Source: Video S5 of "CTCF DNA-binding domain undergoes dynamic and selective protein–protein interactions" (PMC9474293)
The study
CTCF is an insulator protein that helps organise chromatin in 3D. The authors ask whether its DNA-binding domain (DBD, zinc fingers 3-7) takes part in protein-protein interactions, using light-inducible reporters in cells and purified protein in vitro.

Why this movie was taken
It belongs to the in vitro description of the purified protein. There are no cells here: human CTCF DBD fused to eGFP was made in E. coli, purified, put in Tris-HCl buffer at room temperature and imaged by confocal microscopy in a glass-bottom plate. Green is the eGFP-tagged protein; the green bodies are what the paper calls droplets or clusters. The video concerns contacts between droplets and photobleaching (FRAP); which droplets were bleached, and when, is not stated. One panel. The printed clock runs from 0 to 20 min 14.4 s, about 3 s per distinct frame. The white bar's length is not stated for the movie.

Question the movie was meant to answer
How do the droplets behave over time, including when they touch, and what happens to fluorescence in any bleached area?

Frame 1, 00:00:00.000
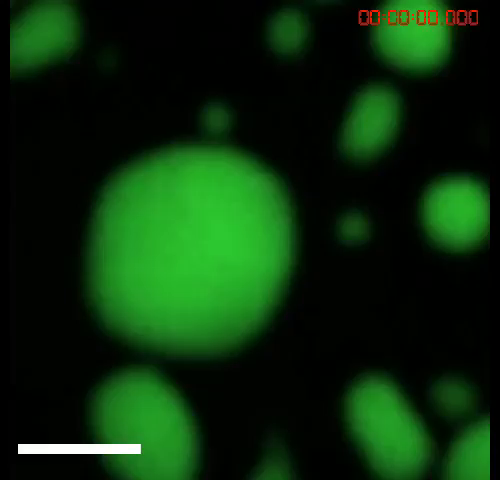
Purified CTCF DNA-binding domain fused to eGFP has gathered into dense bodies in buffer, so whatever holds them together must come from the protein itself (or traces co-purified with it), with no cellular machinery involved. In cells, zinc fingers 3-7 read the core of CTCF's DNA motif, each finger folded around a zinc ion; here the question is whether this region also binds other copies of itself. Many weak, exchanging contacts would give a liquid that fuses on touching, rounds up under surface tension and refills a bleached area by diffusion. Longer-lived contacts would give a gel or aggregate that sticks without merging and stays dark.

At time zero assembly is already well advanced: bright eGFP-rich bodies of very different sizes sit in nearly dark buffer, so protein is strongly concentrated in them. Some are round, but the largest is slightly squared and several are oval or rod-like. Those shapes suggest slow relaxation, perhaps after earlier mergers, or adhesion to the glass; one frame cannot separate these. The faint small bodies may be partly out of focus rather than less dense. The largest lies very close to two neighbours without clear fusion, and no body shows an obvious bleached spot.

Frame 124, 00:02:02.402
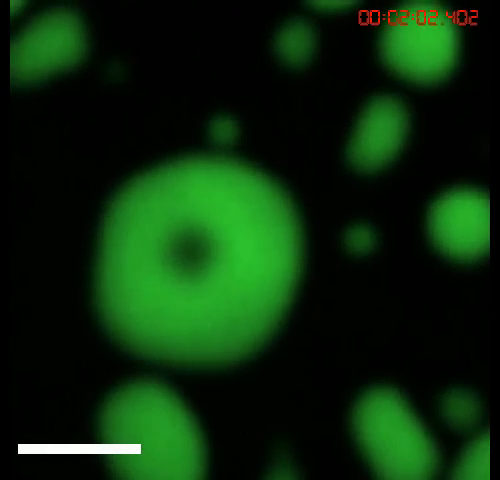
The DBD-eGFP inside the largest droplet is exchanging places, but slowly. Within the first 3 s a laser-bleached spot appears near its middle, where eGFP has lost about four fifths of its fluorescence while the protein presumably stays. Over the next two minutes the spot climbs from nearly black to dim, regaining about a quarter of the lost signal relative to the surrounding protein, and its margin softens. That softening suggests bright molecules diffusing in from the dense phase around the spot as bleached ones leave; eGFP spontaneously regaining fluorescence would brighten the spot without softening its edge. A small focus drift could add to the effect.

A recovery this partial after two minutes points to a viscous, crowded interior, or to a mobile fraction within a more fixed network. The droplet's squared outline and the oval neighbours have not rounded up, and the close neighbours have not merged, consistent with slow relaxation. All the bodies shift together, so that movement is drift, not droplets approaching one another.

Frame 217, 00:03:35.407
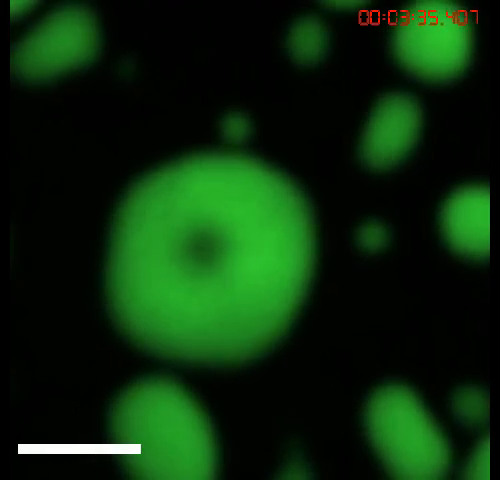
DBD-eGFP keeps moving into the bleached spot of the largest droplet, somewhat more slowly than at first. Over these 93 s the spot's centre rises from about a quarter to over a third of the way back to the level of the surrounding protein, and its edge stays diffuse. Diffusion predicts this slowing: as bright and bleached molecules mix, the gradient driving net exchange flattens. A fraction of protein held in longer-lived contacts would slow recovery too, and only a later plateau could tell them apart. Incoming bright protein probably comes from the surrounding dense phase, since the buffer holds little eGFP.

The droplets themselves hold their shape. The rod-like and oval bodies stay elongated, and the largest keeps its squared outline, so molecules can move locally while surface tension fails to round the whole body on this timescale. Strong viscosity, a partly elastic network or pinning to the glass could each explain that. Its two closest neighbours keep the same spacing and remain unmerged, but without clear contact this does not test fusion.

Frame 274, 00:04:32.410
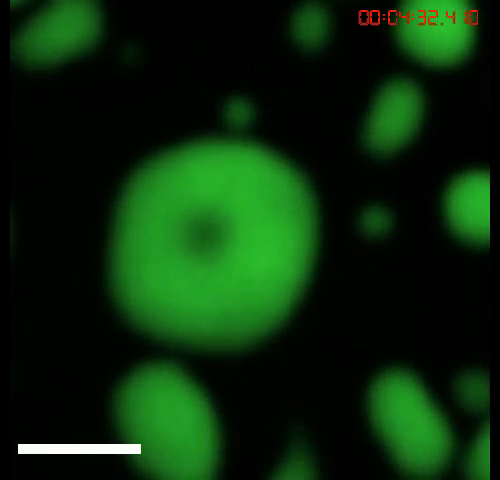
The bleached spot in the largest droplet keeps exchanging DBD-eGFP with its surroundings at almost the pace of the preceding minute and a half. Over these 57 s it recovers from about 37% to 43% of the lost signal, and its margin remains broad and soft. A steady gain of this kind fits slow diffusion through a crowded interior and shows no approach yet to a plateau set by longer-lived contacts.

The spot fades about evenly on all sides and keeps its place within the droplet as the whole field drifts. The interior therefore shows no sign of being stirred by flow, and random motion of molecules between neighbouring contacts is the likelier route of exchange.

The droplets keep their squared, oval and rod-like outlines, and the large one still has not merged with the small body beside it or the oval one opposite. Their spacing holds, so fusion remains untested.

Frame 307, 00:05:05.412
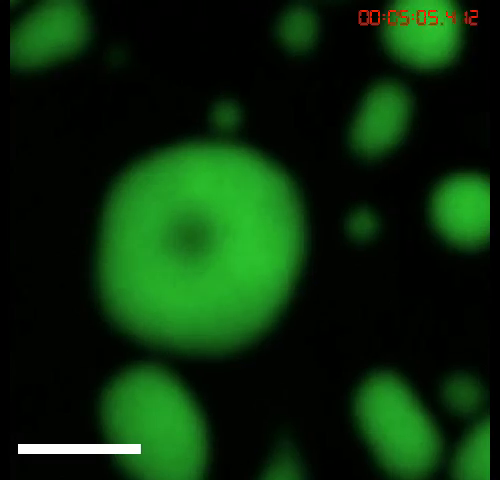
DBD-eGFP in the largest droplet shows little net exchange over these 33 s. The bleached spot ends at about 44% of full recovery, only a point or so above where it began, and keeps its soft margin. The droplets brighten together by a few per cent over the same interval, probably through focus or illumination, so a gain of a few points could be hidden and this short pause is not evidence that exchange has stopped.

The small droplets near the largest one neither shrink nor fade visibly. If protein passed readily through the buffer, small droplets would be expected to lose material to large ones. Their persistence fits slow escape from the dense phase, though half a minute is a weak test. The non-round outlines and the spacing between droplets also hold while the whole field drifts together, so there is still no relaxation or fusion.

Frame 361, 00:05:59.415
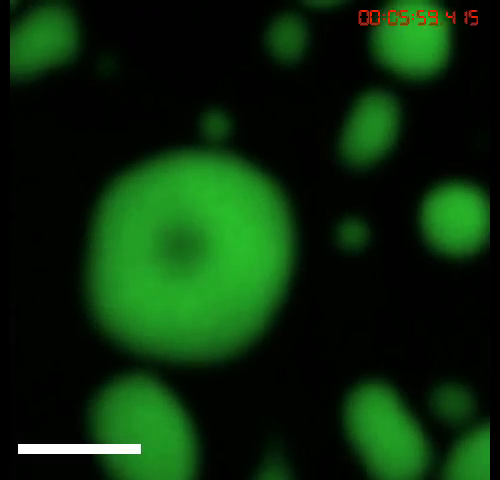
DBD-eGFP is still exchanging in the largest droplet. Over these 54 s the bleached spot recovers from about 44% to 48% of the lost signal relative to the protein around it, even though all the droplets dim slightly together. The rate is below that of the first minutes, as diffusion down a flattening gradient predicts. The dip has also become a little broader than when it was new, about a tenth in radius, so it is growing shallower and wider together. That leans toward slow diffusion within the dense phase, although a fraction of protein in longer-lived contacts could still leave a residue later. The shared dimming of unbleached droplets is only a few per cent, so bleaching by the imaging light does not mask a strong recovery.

The squared and rod-like droplets have not rounded up, and the small droplet beside the largest remains separate. The whole field drifts together, bringing no pair into contact, so fusion is still untested.

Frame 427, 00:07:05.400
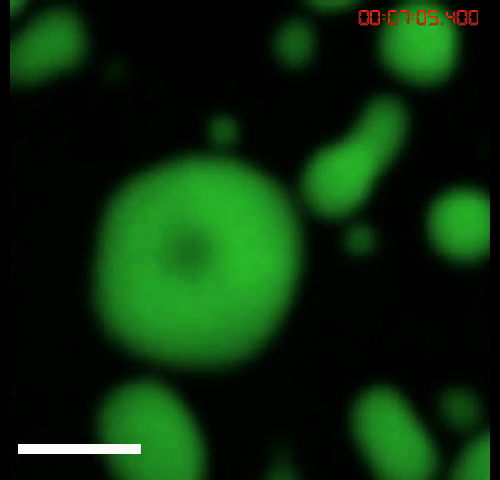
DBD-eGFP droplets can coalesce: a droplet arriving from outside the focal plane touches the oval one beside the largest droplet and begins to merge with it. It wanders first, as a freely suspended droplet should. A haze appears near the small droplet below the oval at 6:29, lies against the oval's tip at 6:32, is almost gone at 6:35 and returns on the oval's other flank at 6:38. By 6:41 it is a bright, round body joined to the oval by a narrow bridge, and its apparent growth until about 6:53 is best read as more of it entering focus. The bridge then thickens steadily, giving a pear-shaped body by 7:05. Overlap in depth could mimic a bridge, but the filled notch and reshaped outlines favour fusion.

Surface tension probably pulls protein into the neck as contacts between DBD molecules break and re-form. This is the first real test of contact, and it weakens the idea of a rigid network: the older droplets' persistent odd shapes may owe more to adhesion to the glass. The bleached spot also keeps recovering, to just over half of the lost signal, so flow at a junction and slow exchange inside a droplet go on together. The newcomer stays separate from the largest droplet.

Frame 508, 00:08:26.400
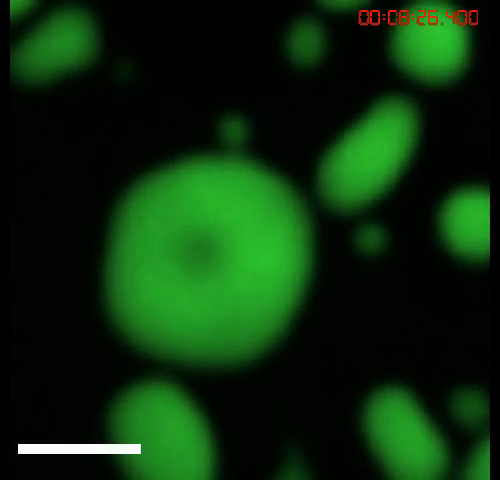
The merged DBD-eGFP droplet keeps flowing into a single body, fast at first and then much more slowly. Its waist fills within about 15 to 40 s and the pear becomes a tapered rod by 7:44, about 1.9 times as long as wide. Over the next 40 s it only smooths and plumps slightly, ending as a blunt oval whose two former halves are about equally bright. Surface tension acts most strongly on the sharply curved notch, so protein fills that first and the drive then weakens. This continued reshaping supports true fusion over overlap in depth.

The product now resembles the older rods and ovals, which have not changed, so those are plausibly earlier mergers that stopped short of rounding. Adhesion to the glass could hold the footprint elongated, or longer-lived contacts between DBD molecules could stiffen the interior; this view cannot separate them. A small droplet also flashes into focus beside the rod-like body at 8:08 and is gone within 3 s, so mobile droplets still pass through the buffer without sticking. The bleached spot recovers further, to nearly 60% of its loss. The gap between the largest droplet and its small neighbour starts to brighten near the end, but they are not yet clearly joined.

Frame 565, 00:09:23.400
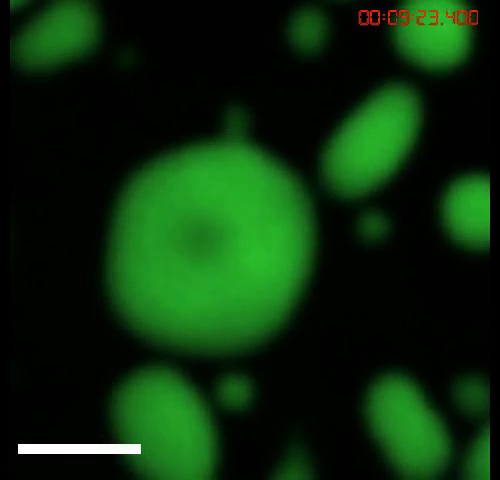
A second merger is probably starting: DBD-eGFP in the small droplet beside the largest is joining its big neighbour. The dark gap between them fills by about 8:56, and over the next half-minute the small droplet dims and stretches into a faint nub, while the large droplet's edge rises toward it. Surface tension would drive this, since higher pressure in the smaller body should push protein through the neck. Blur from overlapping depths could mimic the bridge, but the simultaneous reshaping favours contact. The small droplet sat close for over eight minutes first, so proximity alone was not enough; touching may have been limited by attachment to the glass.

The earlier merger product smooths into a near-ellipse but stays elongated, so relaxation continues slowly. Another small droplet comes into focus between 8:44 and 8:56, probably settling from the buffer, and remains separate from the largest droplet and the oval beside it. The bleached spot persists, with little further gain.

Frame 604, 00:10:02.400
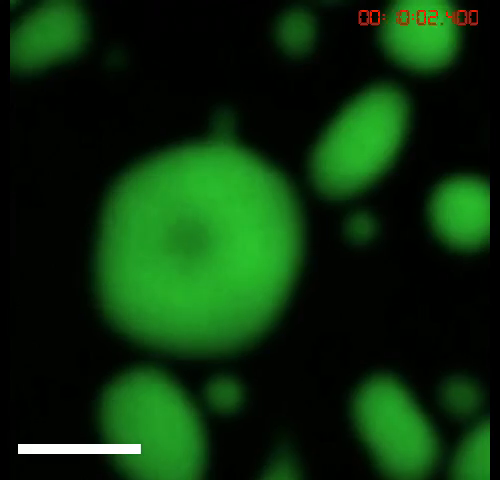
The second merger is continuing slowly: the small droplet is now a faint nub joined to the largest one and loses roughly a sixth of its light over these 39 s, while its neighbour's edge keeps a blunt peak beneath it. An untouched small droplet nearby holds its brightness, so the loss is probably real drainage of DBD-eGFP into the larger body and not a focus change. The pace is unexpected for a simple liquid, in which small bodies relax faster than large ones; the first merger filled a neck between larger droplets in tens of seconds. The nub's foot is probably held on the glass, or stiffened by longer-lived DBD contacts.

The first merger product is still rounding, though slowly, its length falling from about 1.8 to 1.75 times its width. The small droplet that settled lately stays separate from both the largest droplet and the oval beneath it. The bleached spot stays soft and about equally deep, so net DBD-eGFP exchange is too slow to resolve over this interval.

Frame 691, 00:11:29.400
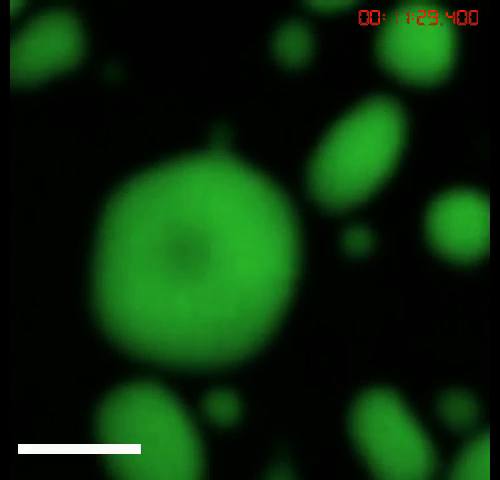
DBD-eGFP keeps draining from the nub into the largest droplet, so the second merger is creeping on. Over 87 s the nub loses about a third of its light, far more than the roughly 6% dimming that the large droplets share, and small isolated droplets fade by only a few per cent. Surface tension probably draws the protein down, while the droplet's edge beneath keeps its blunt peak. A remnant this small should round off fast in a simple liquid, so pinning to the glass or stiffening by longer-lived contacts remains likely.

The first merger product also goes on relaxing: its length falls from about 1.75 to 1.68 times its width, while the older rod keeps its proportions. The small droplet below it stays separate and about the same size, so neither fusion nor loss to larger neighbours is visible there. The bleached spot grows a little shallower relative to the protein around it, reaching about two thirds recovery. Because that ratio allows for the shared dimming, which is probably focus or imaging light, slow exchange is the likelier reason.

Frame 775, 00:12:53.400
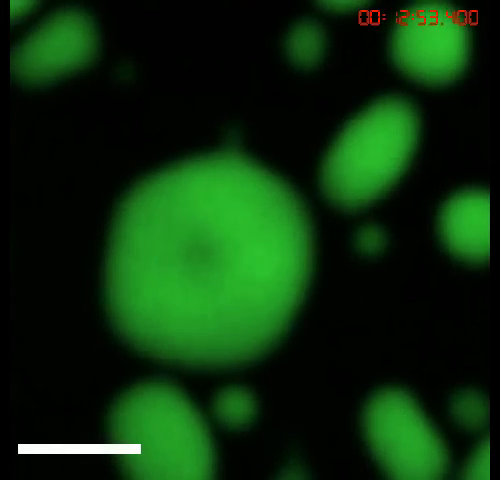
A third coalescence probably occurs: at 11:47 the small droplet that settled between the largest droplet and the oval beneath it suddenly grows. Its light rises by about 13% within 3 s and by about a third over half a minute, and its footprint widens. The extra protein appears first on the side facing the oval and spreads through the body within about 15 s, as if another small droplet had landed on it from out of focus and mixed in. The other small droplets brighten only a few per cent, so a shared focus change cannot explain it, though the partner itself is never seen. Droplet surfaces about three minutes after settling can evidently still fuse.

The second merger goes on: the nub loses about a fifth more of its light while nearly every other droplet brightens, so DBD-eGFP is probably draining into the largest droplet. The brightening also means the earlier slight dimming was mostly focus or illumination, since photobleaching would not reverse. The bleached spot brightens roughly in step with the protein around it, so little further exchange can be resolved here. The first merger product keeps its ellipse.

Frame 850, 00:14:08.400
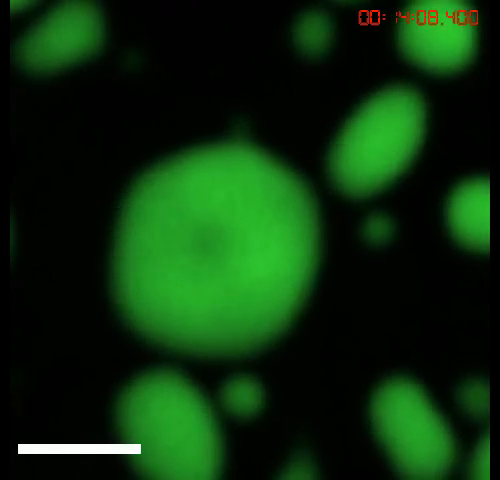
The DBD-eGFP droplets now change very slowly, and the first merger product shows why simple viscosity is a weak explanation. Its ellipse stays about 1.65 times as long as wide over these 75 s, more than five minutes after its neck filled within tens of seconds, and any further rounding is barely measurable. In a free liquid droplet, the same viscosity and surface tension set both steps, so full rounding should take only a few times longer than neck filling. Something else probably holds the shape: a footprint stuck to the glass, or DBD contacts that have become longer-lived since the merger.

The nub on the largest droplet loses about a sixth more of its light and the peak beneath it looks a little blunter, while small isolated droplets hold steady, which fits slow draining. The bleached spot gains a few points, to just over 70% recovery, slightly more than its flicker, so exchange is slow but not over. The small droplet below the ellipse persists, and the whole field drifts together without new contacts.

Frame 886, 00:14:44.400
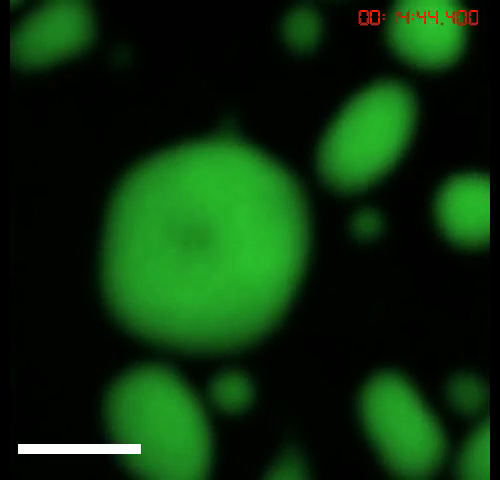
The DBD-eGFP droplets show no new fusion and no resolvable net exchange over these 36 s. The first merger product keeps its ellipse within measurement scatter, and the nub on the largest droplet changes little. The bleached spot keeps its depth and soft margin within flicker.

The lack of relative motion is informative. As the whole field drifts, even the small droplet that came into focus near 8:50 keeps its distance from the largest droplet and the oval beneath it. Before it settled it jumped in and out of focus within seconds, as a freely suspended droplet does by Brownian motion, so it is now probably stuck to the glass. This makes adhesion a more likely reason for the persistent shapes, and would explain why close neighbours rarely meet. It does not rule out longer-lived DBD contacts, which remain a possible cause of the slow recovery inside the largest droplet.

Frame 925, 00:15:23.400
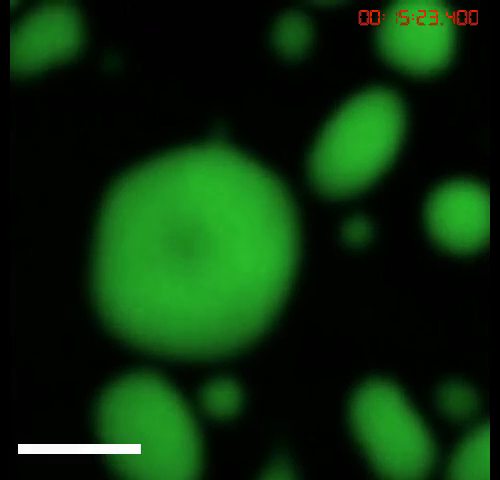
The DBD-eGFP droplets show no new fusion and no resolvable net exchange over these 39 s. The first merger product keeps its elliptical proportions, more than eight minutes after the two droplets touched. The small droplet below it holds its brightness to within a few per cent and its position relative to its neighbours as the whole field drifts, which fits attachment to the glass. The nub on the largest droplet is fainter by roughly an eighth, more than its steady neighbours vary, so it is probably still draining slowly into the larger body.

The bleached spot keeps its depth and soft margin within flicker. It is now only a shallow dip, having regained about 70% of the fluorescence lost at the start, so most of the bleached protein there has probably been exchanged. The remaining dip could reflect DBD molecules held in longer-lived contacts or very slow diffusion, and this interval cannot tell them apart.

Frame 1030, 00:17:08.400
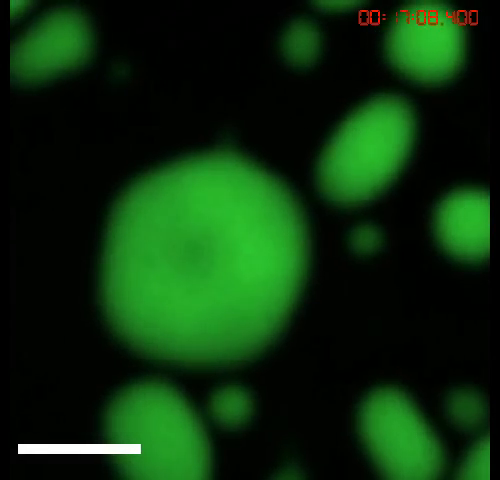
DBD-eGFP is still exchanging in the largest droplet: over these 105 s the bleached spot recovers from about 71% to 75% of its lost signal relative to the protein around it. It remains a shallow, soft-edged dip in the same place within its droplet, so the dense interior is not circulating and random motion of molecules is the likelier route. Recovery this late favours very slow diffusion, without excluding some DBD molecules in long-lived contacts.

The nub on the largest droplet, a faint cap above a blunt peak, loses about a fifth more of its light some eight minutes after it joined, while the small droplet below the ellipse stays equally bright. That difference fits slow drainage of the nub and argues against a focus change. The first merger product keeps its elliptical proportions some ten minutes after its halves touched. No new pair makes contact, and every droplet, small or large, shifts by the same amount as the field drifts, which again fits attachment to the glass.

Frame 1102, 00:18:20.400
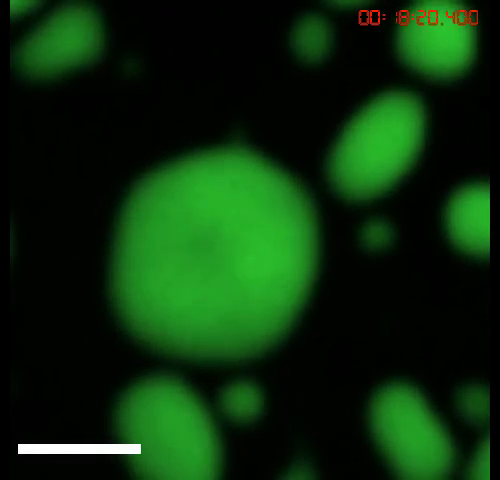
The DBD-eGFP droplets make no new contact over these 72 s, while slow exchange probably goes on in the largest one. The bleached spot recovers from about 75% to 79% of its loss relative to the protein around it. That protein dims slightly at the same time, so focus may contribute to the gain, and a fraction held in long-lived contacts could still account for what remains.

The first merger product keeps its elliptical proportions, about 1.6 times as long as wide. The nub is only a trace on the largest droplet and still fading slightly. The small droplet below the ellipse, in view since the start, has now lasted more than eighteen minutes without clearly shrinking or moving relative to its larger neighbours. That is a long test, and it fits slow escape of DBD-eGFP into the buffer as well as attachment to the glass. Close spacing alone brings about no further fusion here, since the whole field drifts together.

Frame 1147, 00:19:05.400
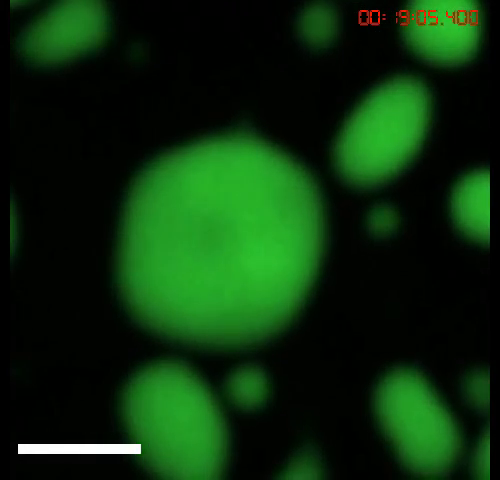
The DBD-eGFP droplets show no new contact, resolvable flow or clear exchange over these 45 s. The bleached spot stays a shallow, soft-edged dip, recovered to about 80%, whose depth varies from moment to moment as much as it differs between start and end, so slow diffusion and a long-lived bound fraction both still fit. The first merger product keeps its elliptical proportions, and the nub persists as a trace on the largest droplet. The small droplet below the ellipse also holds its size and its place among its neighbours as the whole field drifts.

Both visible mergers began before about nine minutes. The only later sign of fusion was the sudden growth of the small droplet by the oval near 11:47, and nothing has joined in the seven minutes since. Fusion probably now lacks partners: two of these events seem to have needed a droplet arriving from out of focus, and few may still be settling onto this patch of glass. The quiet therefore need not mean that the droplet surfaces have lost their ability to fuse, although hardening with age would look the same without a fresh contact.

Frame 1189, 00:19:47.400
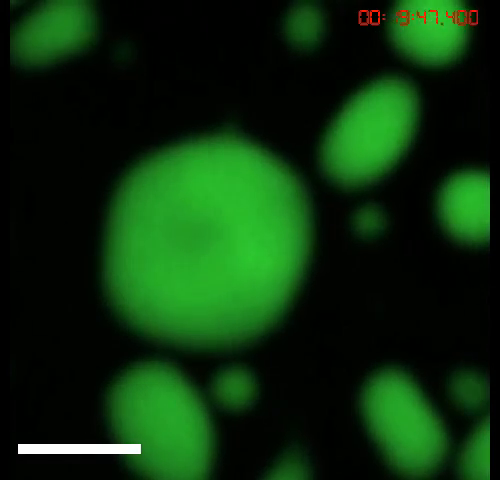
The DBD-eGFP droplets remain arrested over these 42 s, with no new contact, flow or measurable net exchange. The bleached spot in the largest droplet looks slightly deeper and broader at the end, but diffusion cannot refill a spot and then re-darken it. That swing is more likely focus or brightness variation, and it shows how large a change would have to be to count as recovery. The dip that remains still fits either very slow diffusion or DBD molecules in long-lived contacts.

The first merger product keeps its ellipse some 13 minutes after its halves touched, and the nub persists as a faint cap on the largest droplet. The small droplet below the ellipse neither shrinks nor moves relative to its neighbours while the whole field drifts, which again fits attachment to the glass and slow loss of protein to the buffer.

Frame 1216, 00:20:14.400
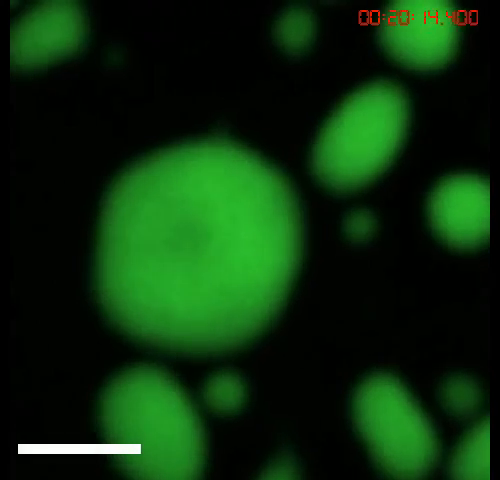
The DBD-eGFP droplets end the movie quiet, with no new contact, resolvable flow or clear exchange over these last 27 s. The bleached spot is again a shallow, soft-edged dip, and the apparent deepening in the previous interval does not clearly continue, which supports reading it as focus or brightness variation. The first merger product keeps its ellipse, the nub remains a trace on the largest droplet, and the small droplet below the ellipse holds its place as the field drifts.

Over 20 minutes, DBD-eGFP behaved as a slow, partly liquid dense phase: one pair clearly fused, with its neck filling within tens of seconds, and then rounded only part-way over minutes. A second, small droplet drained into the largest until about an eighth of its light was left, and another small droplet probably fused with an unseen partner. The bleached spot regained nearly 80% of its fluorescence. Adhesion to the glass probably holds the odd shapes, while very slow diffusion, perhaps with some long-lived contacts, limits recovery. Without an eGFP-only control in view, the movie cannot assign those contacts to the zinc fingers.

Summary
Purified CTCF DBD-eGFP collects into dense droplets in buffer without cells, presumably through contacts between protein molecules. Within the first 3 s, a spot in the largest droplet is bleached. Relative to the protein around it, the spot regains about a quarter of its lost fluorescence by 2 min, half by about 6–7 min and nearly 80% by the end, growing slightly broader as it fades.

Around 6:29–6:41, a droplet wandering in from outside the focal plane joins an oval one. Their neck fills within tens of seconds. The product then rounds slowly, from about 1.9 times as long as wide at 7:44 to 1.7 by 11:29, and stays near 1.6 at the end. Around 8:56, a small droplet beside the largest joins it and drains over minutes, leaving about an eighth of its light. Another small droplet settles beside the oval beneath the largest near 8:56. At 11:47 it suddenly gains about a third more light within half a minute, probably by fusing with an unseen droplet.

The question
The movie answers the question well for contact, partly for mobility. Contact can lead to liquid-like coalescence: the first merger is the clearest case, the draining small droplet a second, and the 11:47 growth a probable third. Neighbours that stay apart do not merge, and the merged body rounds only part-way.

In the bleached spot, fluorescence returns substantially but incompletely. The soft, slowly broadening margin favours exchange with unbleached protein around it. Very slow diffusion explains the long continuing gain; a small long-lived bound fraction remains possible, because the last minutes are too noisy to show a plateau. DBD-eGFP therefore behaves as a slow, partly liquid phase. Other condensates fuse in roughly 0.03 to 2 s [PMC8514506], far faster than here, though this movie's scale is not stated. Other work ties clustering of CTCF on DNA to its zinc fingers [PMC11194110], but without an eGFP-only control this movie cannot assign the contacts to them.

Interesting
1. The first merger fills its neck quickly, yet its rounding slows and nearly stops at an ellipse. Adhesion to the glass probably holds it, since droplets that jump about before landing never move afterwards, though DBD contacts that strengthen with age could too. I am confident of the shape, less so of the cause. Passivated glass, side views and fusions between droplets of different ages would separate these.

2. The small droplet sits beside the largest for over eight minutes before joining, and then drains with a time constant of about three minutes, slower than the larger first merger fills its neck. Contact may be limited by attachment, and draining by a pinned foot. The fading is well supported, because untouched small droplets stay constant; the cause is not. Z-stacks and optical tweezers that press droplets together would test it.

3. Small isolated droplets, including one below the ellipse, last 20 minutes without clear shrinkage. DBD-eGFP may escape slowly into buffer, or ripening may simply be slow at this spacing. Persistence is fairly certain, the cause is not. Bleaching whole droplets, or diluting the buffer, would measure exchange across the surface.

